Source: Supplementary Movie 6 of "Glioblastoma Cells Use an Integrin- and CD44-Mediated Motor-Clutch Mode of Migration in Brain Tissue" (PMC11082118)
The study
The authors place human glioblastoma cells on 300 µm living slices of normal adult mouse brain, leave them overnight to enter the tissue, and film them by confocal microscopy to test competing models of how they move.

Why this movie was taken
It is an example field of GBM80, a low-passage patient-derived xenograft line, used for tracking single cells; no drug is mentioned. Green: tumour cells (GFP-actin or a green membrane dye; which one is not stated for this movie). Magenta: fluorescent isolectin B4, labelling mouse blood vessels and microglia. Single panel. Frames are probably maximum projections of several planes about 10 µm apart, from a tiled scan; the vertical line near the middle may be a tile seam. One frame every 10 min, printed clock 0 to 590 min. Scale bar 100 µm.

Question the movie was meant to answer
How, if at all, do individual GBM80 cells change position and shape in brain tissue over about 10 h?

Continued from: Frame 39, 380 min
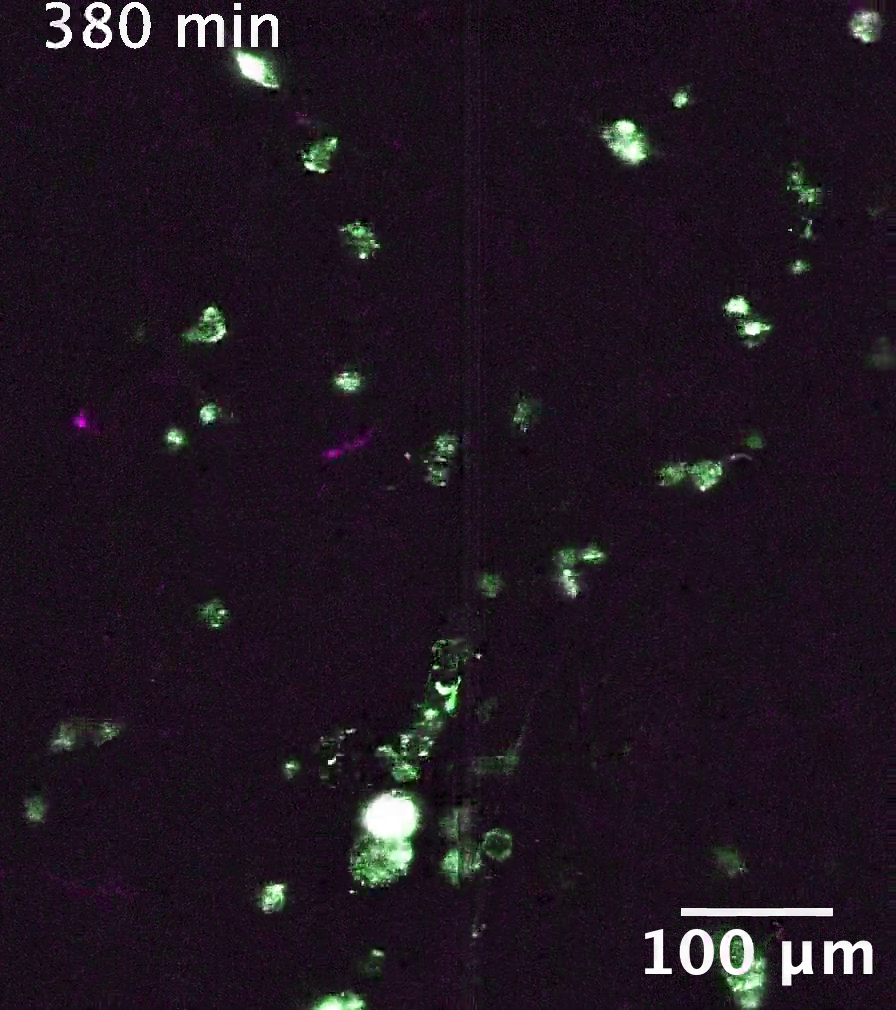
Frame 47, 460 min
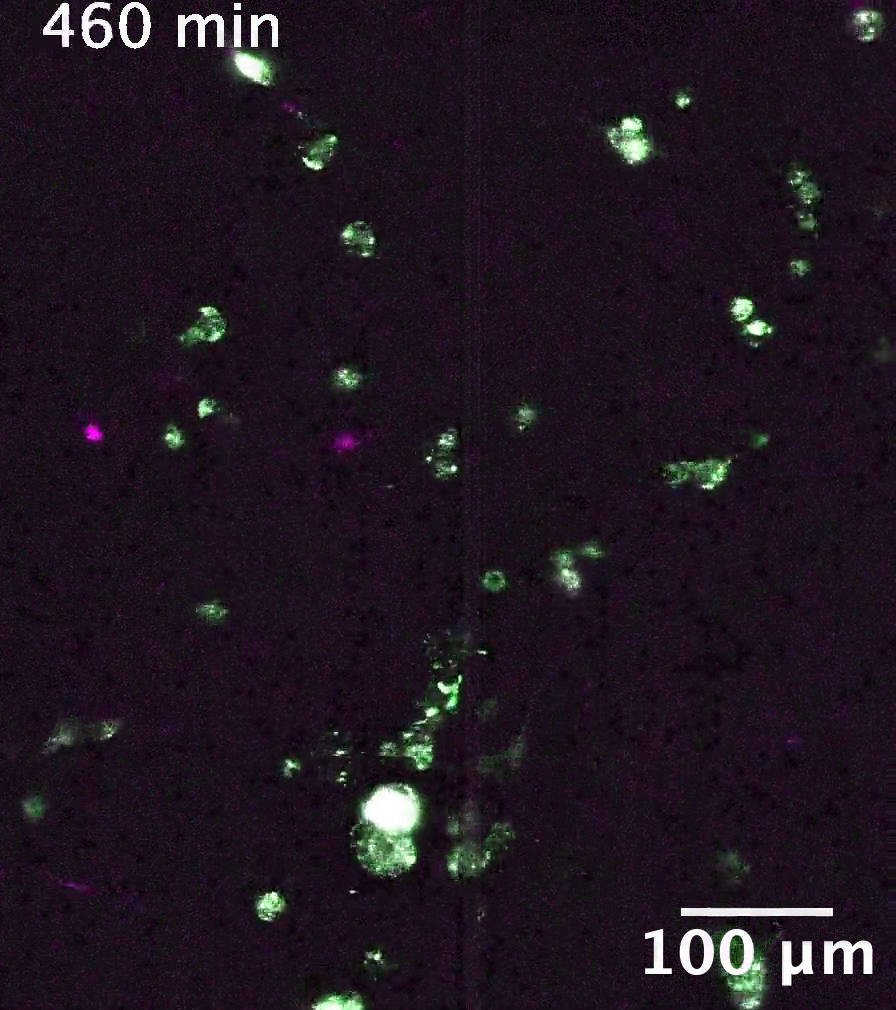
The tumour cells are mostly reshaping and taking small steps; no long translocation is under way. The cell near the top remains a compact spindle and gains at most about 3 µm, so its pause is now prolonged and it shows no new leading process.

At the upper right, the beaded front gathers into a small lobe in line with the cell by about 450 min, while the rear lobe stays put. This favours a protrusion filling with cell contents over shed material, although fusing fragments could look similar. Right of centre, the long-lived thin strand shortens back toward its cell and is almost gone, while the body moves only about 3 µm, so withdrawal is more likely than loss of focus. The elongated cell at far left thins in its middle, leaving a lobe at each end, perhaps by stretching or partial defocus.

Below the clump, a compact cell moves roughly 6 µm away from it, mostly by 430 min, then pauses, again without a resolved process.

Isolectin-positive cells change faster: the far-left one elongates, then rounds up roughly 10 µm from its starting point, while the elongated one left of centre becomes compact. Both probably are microglia withdrawing processes, though defocus could shorten the second.

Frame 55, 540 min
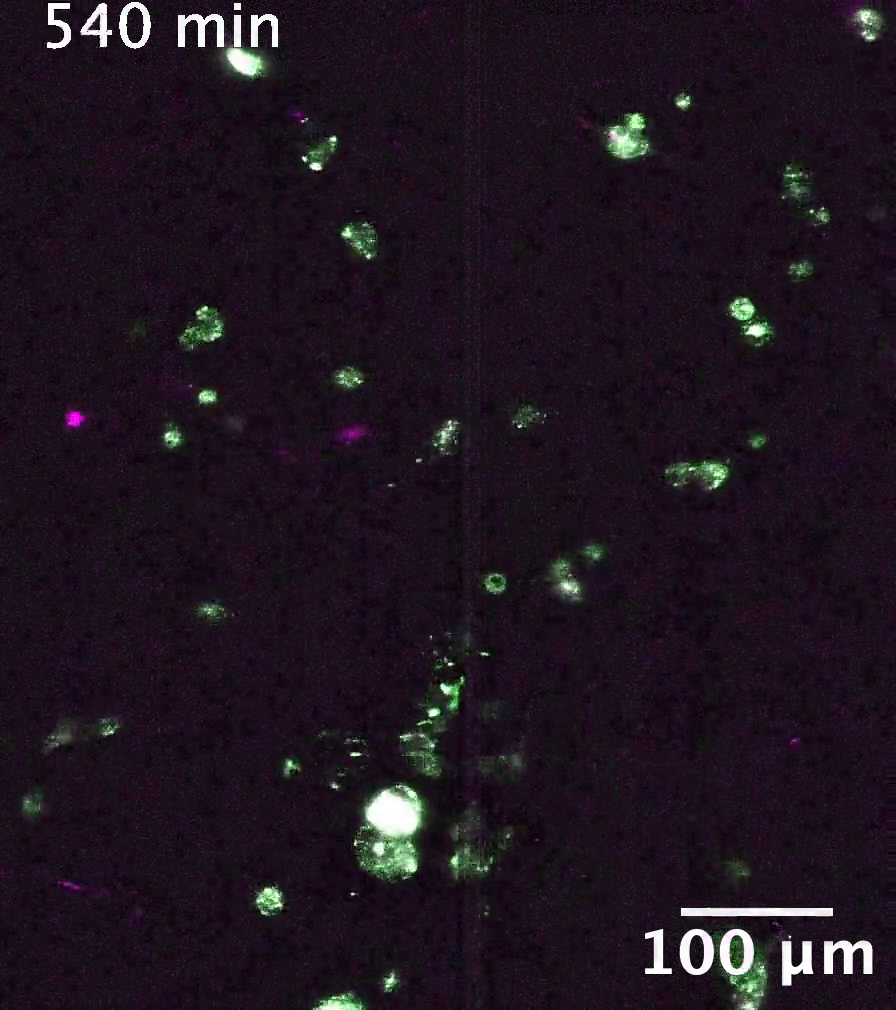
The tumour cells resume moving, still cell by cell. The long-paused spindle near the top advances about 6–7 µm along its earlier direction without regrowing a visible tail, so its stall was a rest between steps. Near the bottom, a small compact cell moves almost 20 µm, mainly after 510 min. It shows only short projections, so local traction, rear squeezing or hidden processes could drive it.

Left of the tile seam, a two-lobed cell loses its lower lobe and becomes one compact body, probably by contraction toward the upper end, though depth change is possible; a bright speck remains outside.

At the upper right, the small lobe shifts about 9 µm sideways while the main body draws away. This weakens my filled-protrusion reading at 460 min and favours a separate small cell or fragment.

The far-left isolectin-positive body stretches by about 500 min, then moves roughly 16 µm, mostly after 510 min; the one left of centre re-elongates. This again suggests motile microglia.

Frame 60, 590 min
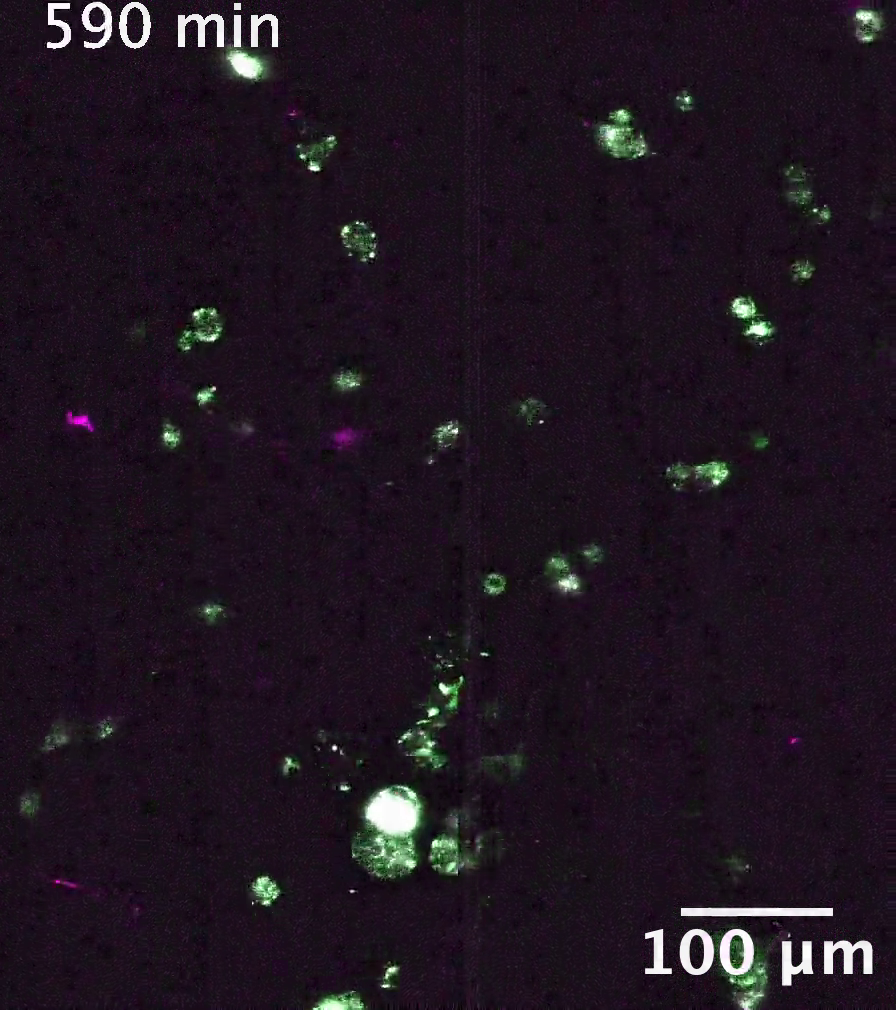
The tumour population ends as it has behaved throughout: a few cells step or reshape while most hold position, including the compact spindle near the top, which slips back only 2–3 µm. Below the clump, the round cell that moved away before 460 min comes back about 7 µm toward it without a resolved long process, so it has wandered rather than made net progress; short-range traction or rear squeezing could each reverse in this way. Beside the clump, a diffuse cell becomes a compact body nearer its neighbours, mainly by 570 min; contraction toward that side is possible, but the tile seam cuts its outline, so I would not score this as migration.

Left of the seam, the cell that had seemed to contract shows a short lower extension again, so that lobe loss was either reversible or a depth change. At left, another cell rounds up with a small lobe beside it.

The far-left isolectin-positive body turns from compact to elongated and angular from about 570 min, with little net travel. Such active reshaping again favours a microglial cell over a fragment.

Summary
GBM80 cells in this slice behave as a mixed population: a few move in steps, while most hold position and remodel their surfaces. In the best example, near the top, a process tip stays nearly fixed while the body advances (30–110 min). The body then fills the former front (by 170 min), and a thin tail trails (240 min) and is lost (by 300 min), when the cell also slips back about 5 µm. It recovers that by 380 min, rests as a spindle, takes a 6–7 µm step between 460 and 540 min, and stops again. It gains about 50 µm on its stationary neighbour, mostly before 240 min. This order fits adhesion at the front, actomyosin pulling the body forward and late release of the rear, but neither adhesion nor force was measured.

Other cells, including one right of centre, move in bursts while compact, and some only wander: a round cell below the clump moves out and returns. One bright-tipped process comes and goes within about 30 min without a body step; a strand on the same cell lasts from about 110 to 440 min, again with only small body movement. Isolectin-positive bodies, probably microglia, move and reshape faster than the tumour cells.

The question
The movie answers partly. Individual GBM80 cells do change position, intermittently and independently, and shape changes are commoner than travel. The top cell shows this most clearly at 0, 70, 240 and 380 min, changing from a long-process form to a tailed form to a compact spindle. Many cells show little clear travel at 590 min.

The movie does not settle the mechanism. The top cell favours front traction, but compact movers leave rear squeezing, hidden protrusions and other mechanisms open. In U251 glioma cells in mouse slices, six of eight leading edges pulled on vessels and two pushed (PMC6818150); here too few vessels show to test this. Drift is also uneven: by 590 min many cells at left have shifted left by 13–23 µm, while many at right have hardly moved, so tracks need local correction. Depth changes, dimming of many cells and the seam limit shape scoring, and from about 240 min the printed clock borders the top cell and could hide a thin new front.

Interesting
1. A compact cell right of centre moves roughly 35 µm beyond drift to join two neighbours that shift much less (0, 240 and 380 min), and stays with them at 590 min. This could be attraction, a shared path or chance. I am fairly sure of the approach, unsure of the cause. Testing whether cells approach neighbours more often than randomised tracks predict, then blocking cadherins or candidate attractants, would help.

2. An isolectin-positive body at the upper right covers about 55 µm between 110 and 170 min, while the far-left one repeatedly reshapes. Microglia activated by slicing or by tumour cells could do this. Microglial identity is probable; a response to tumour is a guess. Tumour-free slices and a microglial reporter such as Cx3cr1-GFP, with a different tumour label, would test it.

3. Some tumour cells seem to be lost. A ring-like cell left of the clump (70 min) becomes scattered specks (240–590 min), and a spread cell right of the clump dims from 110 min and is gone by about 380 min. Apoptosis is plausible, with moderate confidence, but membrane remodelling or movement out of focus is possible. A live caspase-3/7 or membrane-permeability dye with finer z-steps would distinguish them.

